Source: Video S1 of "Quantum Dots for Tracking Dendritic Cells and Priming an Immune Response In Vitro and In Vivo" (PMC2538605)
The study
The authors use quantum dots (QDs, bright fluorescent semiconductor nanocrystals) to image mouse dendritic cells in culture and in lymph nodes, and test QDs as carriers of antigen to T cells.

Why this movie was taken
It is part of the basic description of bone marrow-derived cells given QDs in vitro. The cells were grown from mouse bone marrow with GM-CSF for six to ten days; the culture is mixed, containing dendritic cells and other cells. They sit on a cover glass with QD-containing medium (2 nM in the general method), normally at 37°C. Single panel: a transmitted-light image (grey, cell relief) overlaid with QD-655 fluorescence (red). No inhibitor or maturation treatment is mentioned. The printed clock runs from 00:00 to 29:44, apparently min:s, so about 15 s per frame. The related still figure is described as after 30 min in QD medium; whether clock zero is the moment of QD addition is not stated. No scale bar is visible in the frames.

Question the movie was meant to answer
Which cells in the mixed culture carry QD signal, where in the cell is it, and how do the shape and edges of labelled and unlabelled cells behave over time?

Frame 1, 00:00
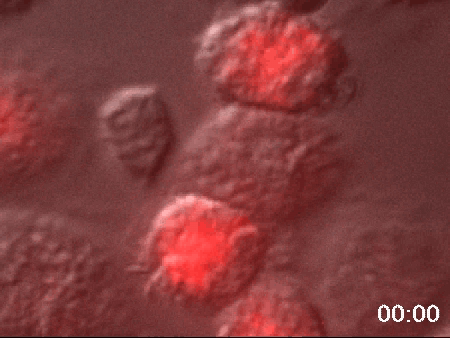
Bone marrow cells grown in GM-CSF become a mixed population, typically including immature dendritic cells, macrophage-like cells and granulocytes. Immature dendritic cells are known to sample fluid constantly: actin pushes up membrane ruffles that fold back and seal into macropinosomes, while receptors feed smaller endocytic vesicles. Cargo then moves inward to endosomes and lysosomes, where antigen is processed for T cells. QD-655 in the medium lets the movie ask which cells hold particles, where they hold them, and whether loaded cells have more active edges.

Loading is already well advanced at clock zero, so these cells met QDs before recording began. Two rounded cells, above and below a broad, granular, weakly labelled neighbour, carry strong QD signal, and cells at the field edges carry some too. In the lower one, signal fills a mass in the cell body while one flank stays dim, perhaps where the nucleus lies; its margin bears a curved fold and thin projections, as expected of a ruffling cell. This suggests pooled endosomes, although one overlaid view cannot exclude surface-bound QDs. The small, angular cell nearby shows no signal above background, so labelling is selective. Shape alone cannot identify either type, and edge activity needs later frames.

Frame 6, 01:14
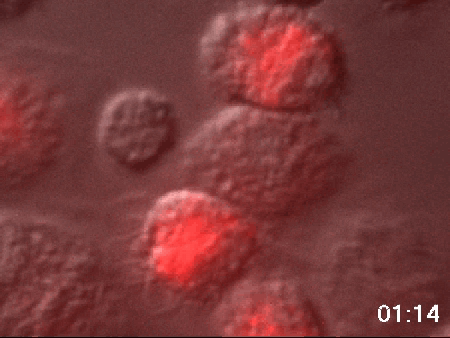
The loaded cells are remodelling their edges within tens of seconds, which fits the actin-driven ruffling expected of fluid-sampling cells. In the lower one, thin projections on the free flank broaden into a pointed, folded veil by about 00:45, then mostly withdraw by 01:14, while the curved fold on its opposite flank flattens within the first 30 s. The upper cell also loses the small loop at its margin. Some folds may have sealed into macropinosomes, but no new vesicle can be followed inward.

QD signal stays in the cell body and barely extends into the veil, which favours pooled internal vesicles over an even surface coat.

The unlabelled small cell is motile too: it pulls in its pointed tail and is round by 00:45, so its angular outline was only a passing posture. Actomyosin contraction and loss of adhesion probably drive this. It remains unlabelled, so shape change alone does not predict QD uptake.

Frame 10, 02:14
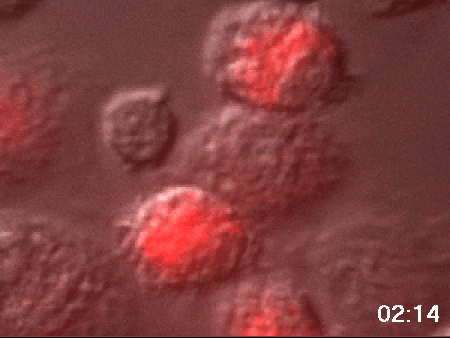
The lower loaded cell keeps rebuilding its edge, and its protrusive activity moves around the margin. A thin veil with a spike reappears at its lower free corner by 01:30 and shrinks back into a low fringe by 01:45. By 02:00 to 02:14 several fine projections stand higher on the same flank, while the cell body becomes rounder. Local actin assembly that switches on and off within 15 to 30 s would explain this. The projections carry little QD signal, again favouring internal stores.

In the upper cell, the QD mass now curves around a rounded dim region that becomes clear by 02:00. This is probably the nucleus, with loaded endosomes or lysosomes crowded beside it, though a large unlabelled vacuole is possible. A small protrusion also persists at its outer margin from 01:30.

The unlabelled small cell becomes angular again, with a flattened edge and a pointed corner by 02:14. It is therefore cycling between shapes, not rounding up for good, and active edges are not exclusive to loaded cells.

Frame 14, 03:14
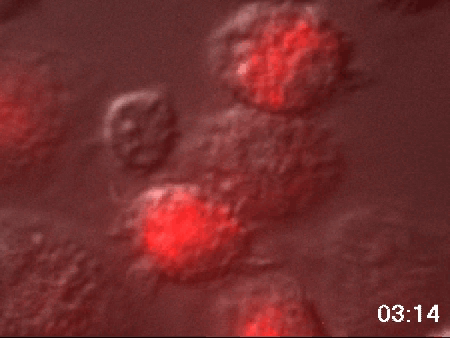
The lower loaded cell is crawling as well as ruffling: its QD-filled body has moved about a quarter of its diameter toward the small unlabelled cell since 00:00, while the small cell stays put. Its fine projections thicken into a fringe around 02:29 to 02:45, then sink back by 03:14, while a faint curved thread or veil appears beyond the cell, toward the small one, and slender processes stretch out from the opposite flank. The oblique QD mass becomes a little rounder without shrinking; vesicle movement or slight rolling of the cell could do this. Its stronger look at 03:14 is not evidence of new uptake, because the transmitted background darkens too.

In the upper cell, QD signal looks grainier, which fits many separate vesicles. The QD mass keeps its hollowed edge beside the dim region even as that region's border blurs in the transmitted image, so vesicles have not spread over the presumed nucleus; a small focus shift explains the blur better. The outer protrusion sharpens into a thin spike.

The unlabelled cell loses its corner and becomes oval. Rounded internal structures become clear, perhaps vacuoles or nuclear lobes, yet none carries QD signal.

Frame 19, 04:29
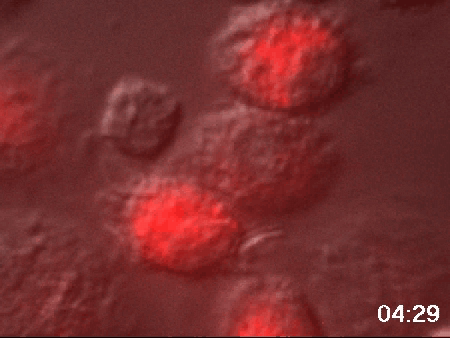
The lower loaded cell shifts its protrusive activity from one side to the other. The faint thread seen beyond it at 03:14 proves to be a process rooted at its corner: it swings outward, straightens into a spike by 03:44 to 03:59, then is gone by 04:14. A stiffening actin bundle, then disassembly or retraction, would explain this. Meanwhile a leaf-like veil rises beside the opposite flank at 03:59, where slender processes stood before, and sharpens into a curved fold by 04:29. It probably belongs to this cell, though a flat neighbour could be its source. Neither structure carries clear QD signal.

Inside, the QD mass spreads over about a tenth more area and turns grainy as the cell becomes a smoother oval; vesicle dispersal, rolling or focus could each contribute.

In the weakly labelled cell, QD signal begins to resolve as a faint collar around a QD-poor centre, probably cytoplasmic vesicles around the nucleus. It also raises a brief spike at 03:44 to 03:59, so low loading does not mean a still edge. The unlabelled cell cycles again, angular by 03:44 and rounded by 04:29 with a thin trailing process, still without QDs.

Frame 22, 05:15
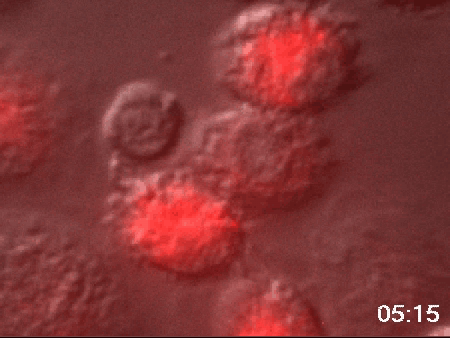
The lower loaded cell switches its protrusive side again. The curved fold on one flank shortens to a stub against the cell by 05:00 and is gone by 05:15, which strengthens the view that it belonged to this cell. Meanwhile, folds thicken on the margin facing the unlabelled cell from 04:45, and a beaded process spans much of the gap by 05:15. Either cell could own it, so contact is not established. Local actin turnover explains this better than growth of the whole edge. The new folds carry little QD signal, while the interior stays packed.

The upper loaded cell also raises thicker folds on both flanks, while its QD mass keeps its size and its hollow beside the presumed nucleus. Edge and interior can therefore change independently.

The unlabelled cell rounds up with a smooth rim, keeping only a short spike that appeared at 04:45. A ring-like internal structure emerges, perhaps a ring-shaped nucleus, which is frequent in mouse neutrophils [PMC1310526], though vacuoles remain possible. It still holds no detectable QDs.

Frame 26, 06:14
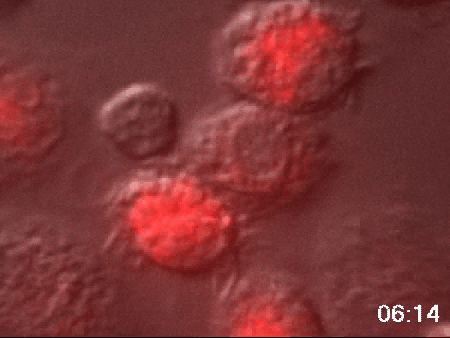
The lower loaded cell folds its exploratory process back into its own margin. The beaded process curls into a loop by 05:30 to 05:44, then collapses into a low veil by 06:14. This suggests that it belonged to this cell and made no lasting attachment to the unlabelled one. As it disappears, fine straight spikes become clear along both flanks by 06:00 to 06:14, probably actin-bundled filopodia or retraction fibres, although a small focus shift could help reveal them. They carry little QD signal while the grainy interior remains packed.

The weakly labelled cell now shows a smooth, round region, probably its nucleus, with QD signal mainly in the surrounding cytoplasm. In the upper cell, QDs occupy a narrower central mass inside a broad, granular, nearly unlabelled rim, favouring inward-clustered endosomes over a surface coat.

The unlabelled cell loses its short spike by 05:30 and bulges to one side by 06:14. Its internal ring breaks into shifting lumps, weakening the ring-nucleus reading; it still shows no QDs.

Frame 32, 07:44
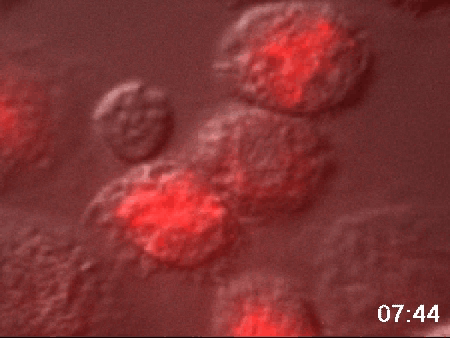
The lower loaded cell replaces a local ruffle with a broad veil, another switch in where actin pushes its membrane out. The fold facing the unlabelled cell thickens by 06:44, reaches toward it by 06:59, then sinks. By 07:29 to 07:44 an arched veil spreads along the outer flank, almost free of QD signal. Elsewhere, a projection near the lower neighbour curls into a loop by 06:30, shrinks at 07:14 and is gone by 07:29. Such folding could trap fluid, but no vesicle is seen forming. The QD mass hardly changes in area or elongation, so its contents are not visibly redistributed by all this edge activity.

The unlabelled cell bulges toward that ruffle around 06:59, then rounds up and separates by 07:29. Any touch was brief and transferred no detectable QDs.

The upper cell withdraws its spikes on one flank and raises a short one opposite. In the weakly labelled cell, a QD-rich spot marks the collar on the side facing the lower loaded cell, probably clustered endosomes. The collar persists while the border of the presumed nucleus blurs, so that blurring is probably focus.

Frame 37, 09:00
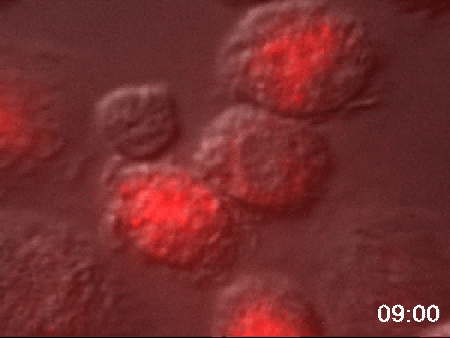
The lower loaded cell finishes closing the gap to the unlabelled cell and draws its broad veil back in. Its QD-filled body has now moved almost half a cell diameter toward that stationary neighbour since 00:00, so its turnover of ruffles accompanies slow crawling. The arched sheet on its outer flank closes on the body, thickens into a fold by 08:30 to 08:45, then thins by 09:00 as a small fold rises at the corner nearest the unlabelled cell. A ruffle folding back this way could enclose fluid, but no sealed vesicle is visible. The QD mass stays similar in size and becomes slightly rounder.

The upper cell loses its short spike, while a thin curved process, faint at 08:14, lengthens along its opposite lower flank by 09:00. It is nearly QD-free and probably actin-supported.

In the weakly labelled cell, QDs form an incomplete collar around the round region, whose border is clear again. This supports a nucleus surrounded by vesicles.

The unlabelled cell flattens one edge and grows a corner by 09:00. Its internal lumps become curved bands, which again leaves a lobed nucleus possible, and it still shows no QDs.

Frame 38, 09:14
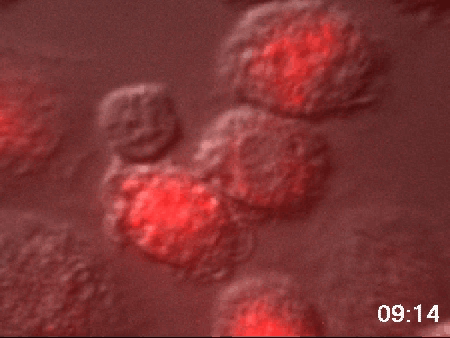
The lower loaded cell is working two parts of its margin at once, so its ruffling need not be confined to one side. The fold at the corner nearest the unlabelled cell rises until it appears to meet that cell's underside, while a thin, rounded veil becomes clear on the opposite flank, beside the weakly labelled cell. Local actin assembly in separate patches would explain this. Both structures remain nearly free of QD signal. The QD mass looks lumpier, with distinct clumps near its edge, as expected of separate endosomes, but the whole image is brighter, so this is not evidence of new uptake.

The upper cell draws its thin process closer to its margin, suggesting retraction or folding back. The unlabelled cell's corner softens and its internal bands rearrange again, leaving its nuclear shape unresolved. Despite the apparent touch, it gains no detectable QDs.

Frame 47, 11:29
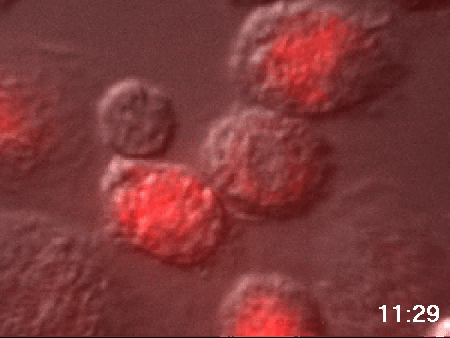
The lower loaded cell stops advancing beside the unlabelled cell and concentrates its ruffling at one corner. The rounded veil beside the weakly labelled cell is still out at 09:29 but gone by 10:00, and that flank is smooth by 10:44. Meanwhile the opposite corner's thin fold straightens into a spike against the unlabelled cell at 09:29, thickens into stacked folds by 10:30, and forms a broad, nearly QD-free wedge at 11:29. This patch has lasted over two minutes, far longer than most earlier folds, so actin assembly is probably being renewed there. Contact with the neighbour might favour this, but cannot be shown. The QD mass lies toward this corner, while the opposite flank holds a rounded, dimmer lobe, probably the nucleus.

The unlabelled cell rounds up again by 11:00 and stays QD-free despite this closeness; its bands rearrange into scattered lumps.

The upper cell's thin process is gone by 10:30. Its QD mass has now moved about a fifth of the cell's length since 00:00, away from the unlabelled cell, with folds on the leading side, which fits slow crawling.

In the weakly labelled cell, a round pit becomes clear near its margin from 10:30, possibly a macropinosome, though its formation was not seen and QD signal is no lower there than around it.

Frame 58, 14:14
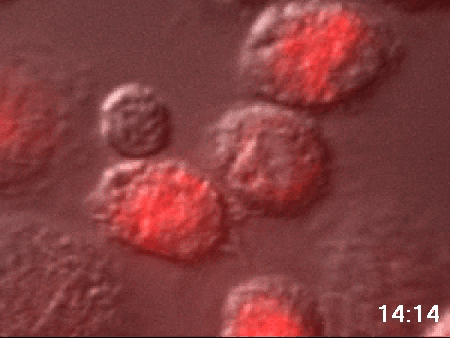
The lower loaded cell reshapes its long-lived ruffle from a wedge into a curved wall around a QD-poor hollow. The folds arch along the corner by 12:00, thicken beneath the unlabelled cell by 12:59, and form an open-looking arc by 13:44 to 14:14, with fine projections on the outer flank. Sustained actin assembly could build such a cup before macropinocytosis, but neither closure nor an incoming vesicle is visible. Small projections also appear beside the weakly labelled cell from 12:59, so activity is not confined to this corner.

The unlabelled cell flattens toward the ruffle, and a fine strand seems to span the gap at 12:59 to 13:14. It then rounds into a smaller outline and separates, probably by cortical contraction, still without detectable QDs.

The weakly labelled cell draws in its margin facing these two cells and becomes rounder. Its QD signal closes into a nearly complete collar around the presumed nucleus, well inside the cell margin, as expected of cytoplasmic vesicles and not of a surface coat. The streak that sharpens beside the nucleus is relief, perhaps a fold of the nuclear edge, and carries no extra QD signal. The possible macropinosome stays in view with a raised rim, so it is a lasting vacuole or pit rather than a transient gap between ruffles.

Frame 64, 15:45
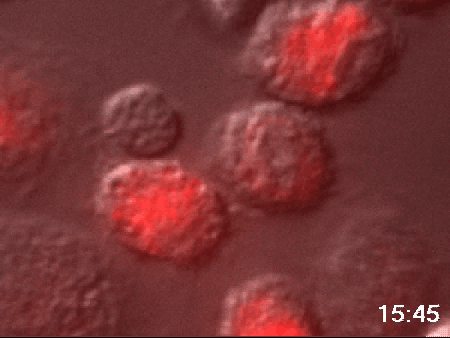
The lower loaded cell folds its long-lived ruffle down onto its body. The arc around the QD-poor hollow becomes a smooth, rounded rim by 15:30, leaving a small dark pit beneath it at 15:45. Similar small pits lie along that margin and could be new macropinosomes, but closure is not resolved and they may be gaps between folds. On the opposite flank, a long thin process is out at 14:29, shortens, curls against the edge by 15:14 to 15:30 and is gone by 15:45. The QD signal stays in the interior throughout.

The upper cell reaches the end of its advance: by 15:45 it has moved about a third of its length away from the unlabelled cell since 00:00. A smooth, QD-poor region with a sharp border emerges on its outer flank from 15:14, matching the hollow in the QD mass. This supports a nucleus with vesicles packed beside it, although a vacuole or fold remains possible.

The unlabelled cell spreads from its compact, round shape and grows a corner with a fine projection by 15:45, so its rounding was again temporary. Another cell with little or no QD signal moves in beside the upper cell.

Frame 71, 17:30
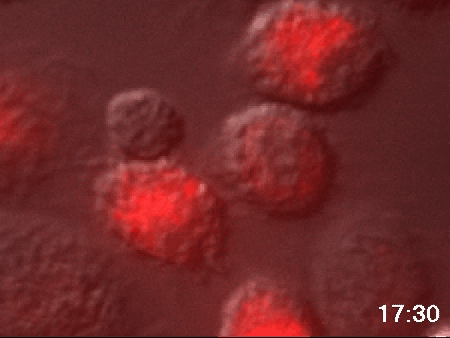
The lower loaded cell shifts from folding its ruffle down to sending out narrow processes at two opposite corners. From 16:00 a thin, nearly QD-free strand rises beside the unlabelled cell, clear at 16:15 to 16:30. It fades by 17:14, and by 17:30 fine threads point outward from that corner instead. The far corner raises a thin veil at 16:15 and still tapers to a point at 17:30. Bundled actin probably supports both, though retraction fibres are possible.

The pits under the former ruffle disappear, so macropinosome formation remains unproven. A compact QD spot stands out by 17:14 near the margin facing the weakly labelled cell, probably clustered endosomes; its origin was not seen, and a focus change could reveal it.

The upper cell begins to reverse: its QD mass turns back toward its starting side by about a tenth of the cell's length, while keeping its size and its hollow beside the presumed nucleus. In the weakly labelled cell, the QD collar stays closed around its dim centre even as the relief beside it softens. The unlabelled cell rounds up by 16:15, still QD-free, and the visitor beside the upper cell leaves view.

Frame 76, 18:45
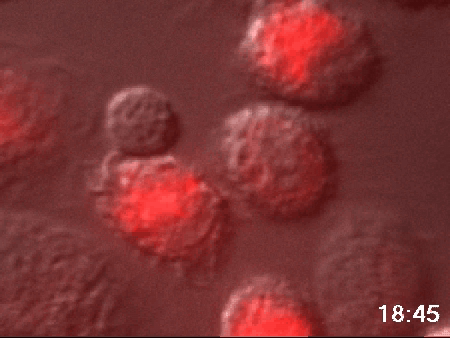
The lower loaded cell bends an exploratory process back onto its own corner. By 17:44 one of its threads has become a curved process pointing away from the body. It swings inward by 18:00 and forms a nearly QD-free hook beneath the unlabelled cell from 18:14, still present at 18:45. Bending of a weakly supported filopodium or the rim of a ruffle could do this; no enclosed vesicle is resolved. The opposite corner loses its point by 18:00, then puts out a thin veil at 18:45, beside a curved ridge that is probably another fold.

The upper cell's QD mass keeps moving back toward its starting side and gathers against that flank, where folds sharpen. It leaves a broad QD-poor lobe, probably nucleus and thin cytoplasm, on the flank that had been leading. Reversal of crawling or vesicle movement could do this; overall brightening rules out reading it as uptake.

In the weakly labelled cell, small pits persist near the margin, possibly vacuoles or gaps between folds, with QD signal no different from their surroundings, and fine projections appear facing the upper cell. The unlabelled cell stays compact, round and QD-free, so nearby ruffling alone does not load it.

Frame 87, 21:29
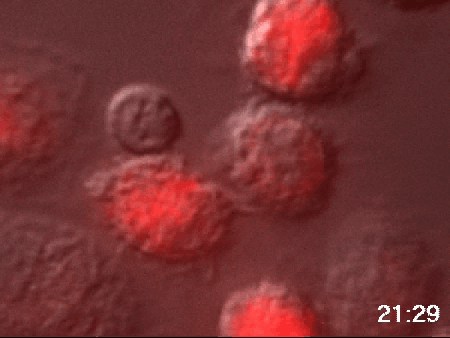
The lower loaded cell replaces its hook with a new ruffle and stretches into a lens shape, active at both ends. The hook has gone by 19:44. By 20:29 a pointed veil extends from the same corner, folds into a sharp-rimmed loop by 20:59 and blunts by 21:29, so this corner, opposite the presumed nucleus, seems to be a recurring site of actin assembly. At the other end, thin strands reach along the underside of the weakly labelled cell from 19:14 and persist for over two minutes. They may be anchored filopodia, though their owner and true contact are unresolved. Both structures remain nearly QD-free.

The upper cell draws in its former leading flank, leaving a spike that hooks by 20:59 and shortens by 21:29. Its QD mass elongates a little without shrinking, which suits a contracting cell body.

A loaded cell at the lower field edge gains QD signal: what is in view rises about 1.4-fold from 16:00 to 21:29, while the other loaded cells stay roughly level. Uptake, rounding up or vesicles moving into view could each do this.

The weakly labelled cell raises fine projections toward the upper cell and a faint veil on its free flank by 20:59.

The unlabelled cell stays round and QD-free, but curved lumps sharpen inside a smooth rim, again allowing a lobed nucleus, though focus may contribute.

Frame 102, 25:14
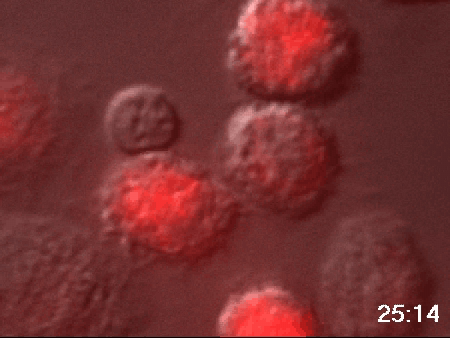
The lower loaded cell keeps ruffling at old and new sites without a stable leading edge. Its recurring corner blunts by 22:45, regrows a point at 23:30 and is drawn in by 25:14. On the margin facing the weakly labelled cell, a narrow finger stands up at 23:59, curls into a small fold by 24:30 and is gone by 25:14. This fits brief actin protrusion and collapse, with QDs still mainly in the body and no vesicle seen sealing.

The weakly labelled cell also ruffles: its free shoulder thickens into a QD-poor lobe by 22:45 to 23:30, then settles into a broad rim. Inside, the QD collar still surrounds the presumed nucleus. A small ring-shaped structure in relief lies over the collar's brightest patch, perhaps a vacuole among loaded vesicles; the QD signal itself does not form a small ring there.

In the upper cell, the QD band spreads into a broader, rounder, grainy mass as short spikes appear on one flank, suggesting vesicle dispersal or rolling.

The unlabelled cell flattens slightly against the loaded neighbour, yet remains QD-free; its internal lumps separate, leaving nuclear shape unresolved.

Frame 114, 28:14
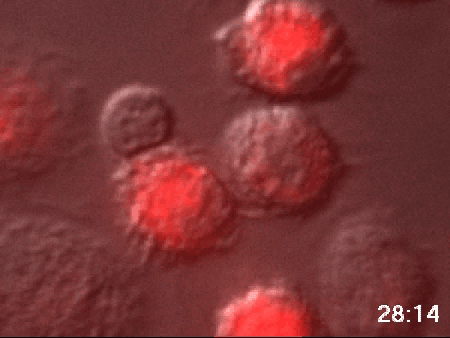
The lower loaded cell rounds up while it keeps ruffling, so cortical contraction and local actin assembly probably run together. Its tapered end beside the weakly labelled cell is drawn in, and its QD mass turns its long axis by about 60 degrees by 28:14 without shrinking, with the dim presumed nucleus still beside it; the whole cell body may be swivelling. A QD-poor veil builds again beneath the unlabelled cell from 26:45, and fine spikes fringe the opposite free flank, perhaps filopodia or retraction fibres. The thin curved edge under the weakly labelled cell outlasts that withdrawal, so it may belong to that cell instead.

The upper cell raises a veil on its outer flank by 26:45 that sharpens into a hooked, nearly QD-free process and persists to 28:14. Its QD mass shrinks by about a fifth and gathers centrally by 27:45, showing that the earlier spreading was reversible.

In the weakly labelled cell, the QD-poor shoulder flattens and the small vacuole-like ring fades from the relief after 26:15, while the QD collar persists unchanged, so a focus shift is a likely reason. The loaded cell at the field edge also extends faint folds. The unlabelled cell's flattened side tilts along its neighbour, still without detectable QDs.

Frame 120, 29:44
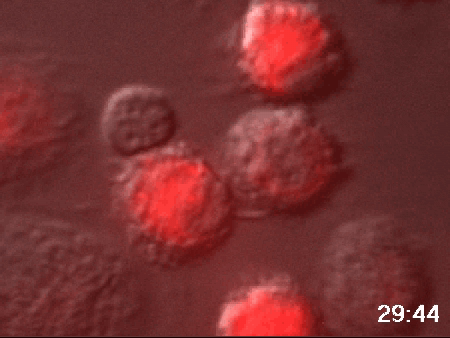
The upper loaded cell dismantles its hooked process. It holds the hook until about 28:44, draws it in from 28:59, and by 29:44 has a compact flank with QDs close to its edge. Faint threads lie outside that flank, perhaps retraction fibres revealed by a focus shift.

The lower loaded cell recycles its edge faster. Spikes on its free lower flank gather into a looped fold by 28:44, then spread into a low, frilled ruffle by 29:44, again nearly QD-free. This links some spikes to ruffle formation, making retraction fibres less likely there, but no macropinosome is seen sealing.

The loaded cell at the lower field edge ends with about twice its starting QD signal in view. The upper and lower cells show no such rise, though their brightest parts lie near the display limit. The weakly labelled cell keeps its QD collar, and the thin edge beneath it persists. The unlabelled cell broadens, and its interior resolves into several rounded lumps, leaving a lobed nucleus or vacuoles possible.

It ends without detectable QDs after half an hour of shape change, often beside a loaded neighbour. Motility and proximity therefore do not ensure loading; differences in uptake capacity probably matter, though the cell types remain unproven.

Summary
In GM-CSF marrow cultures, immature dendritic cells are known to take up fluid and particles through actin-driven ruffles and smaller endocytic vesicles. Here loading was already advanced at 00:00, so the movie mainly shows loaded cells crawling and remodelling their edges. The lower loaded cell moved almost half its diameter toward a stationary, unlabelled cell by 09:00 and stopped beside it, raising, folding and withdrawing veils and spikes within tens of seconds. One corner stayed active longer: folds gathered from 09:14, arched around a hollow by 14:14 and folded down by 15:45. That corner formed a hook at 18:14–18:45 and ruffled again at 20:29–21:29 and from 26:45. The upper loaded cell advanced about a third of its length by 15:45, then reversed and rounded up, ending compact at 29:44. QDs stayed in cell bodies. In the weakly labelled cell they formed a collar around a presumed nucleus from about 04:00 to the end, as that cell changed from broad to round. The small unlabelled cell alternated between angular and round. No macropinosome was seen sealing.

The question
The movie answers partly. It clearly shows unequal labelling: the upper, lower and some field-edge cells carry strong signal, the broad neighbour little, and the small cell none detectable from 00:00 to 29:44. Signal fills cell bodies as grainy clumps (09:14), hollowed beside a QD-poor region (02:14, 15:45), while protrusions stay nearly free of it. The weak cell's collar lies well inside its margin (14:14, 29:44). This favours internal vesicles, but a single overlaid view cannot exclude some surface binding. In another movie of this study, QDs first outline a cell and then collect in puncta over about ten minutes, a stage these loaded cells had probably passed. Loaded cells ruffle continually (05:15, 09:14, 29:44); the weakly labelled cell ruffles less, and the unlabelled cell changes shape with only short projections. The upper and lower cells show no lasting rise in signal, though near-limit brightness could hide one. Cell identity, uptake route and uptake rate remain unanswered.

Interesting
The small cell stays QD-free despite half an hour of motility and repeated closeness to a loaded neighbour. Its rounded internal lumps (29:44) could be a lobed granulocyte nucleus or vacuoles. The lack of detectable signal is clear; its identity is a guess. Ly6G, CD11c and DNA staining, with a dextran uptake assay, would test it.

The lower cell crawls up to that small cell and then ruffles repeatedly at the corner facing it, with QDs toward this corner and the presumed nucleus opposite. Contact might locally sustain actin signalling, or the site might reflect the cell's own polarity. Approach and recurrence are well supported, the cause is not. LifeAct and PIP3 reporters could be imaged in cells with and without a micropipette-placed neighbour.

A loaded cell at the lower field edge doubles its visible QD signal, mostly after 16:00, while others do not. Separately, the upper cell's QD mass shrinks by about a fifth at 25:14–27:45 after spreading. Uptake, endosome transport, rounding and movement into view could each contribute, so confidence in any one is low. Three-dimensional imaging of whole cells with LAMP1 and nuclear markers, with QDs washed out or left in and with or without nocodazole, would separate these.

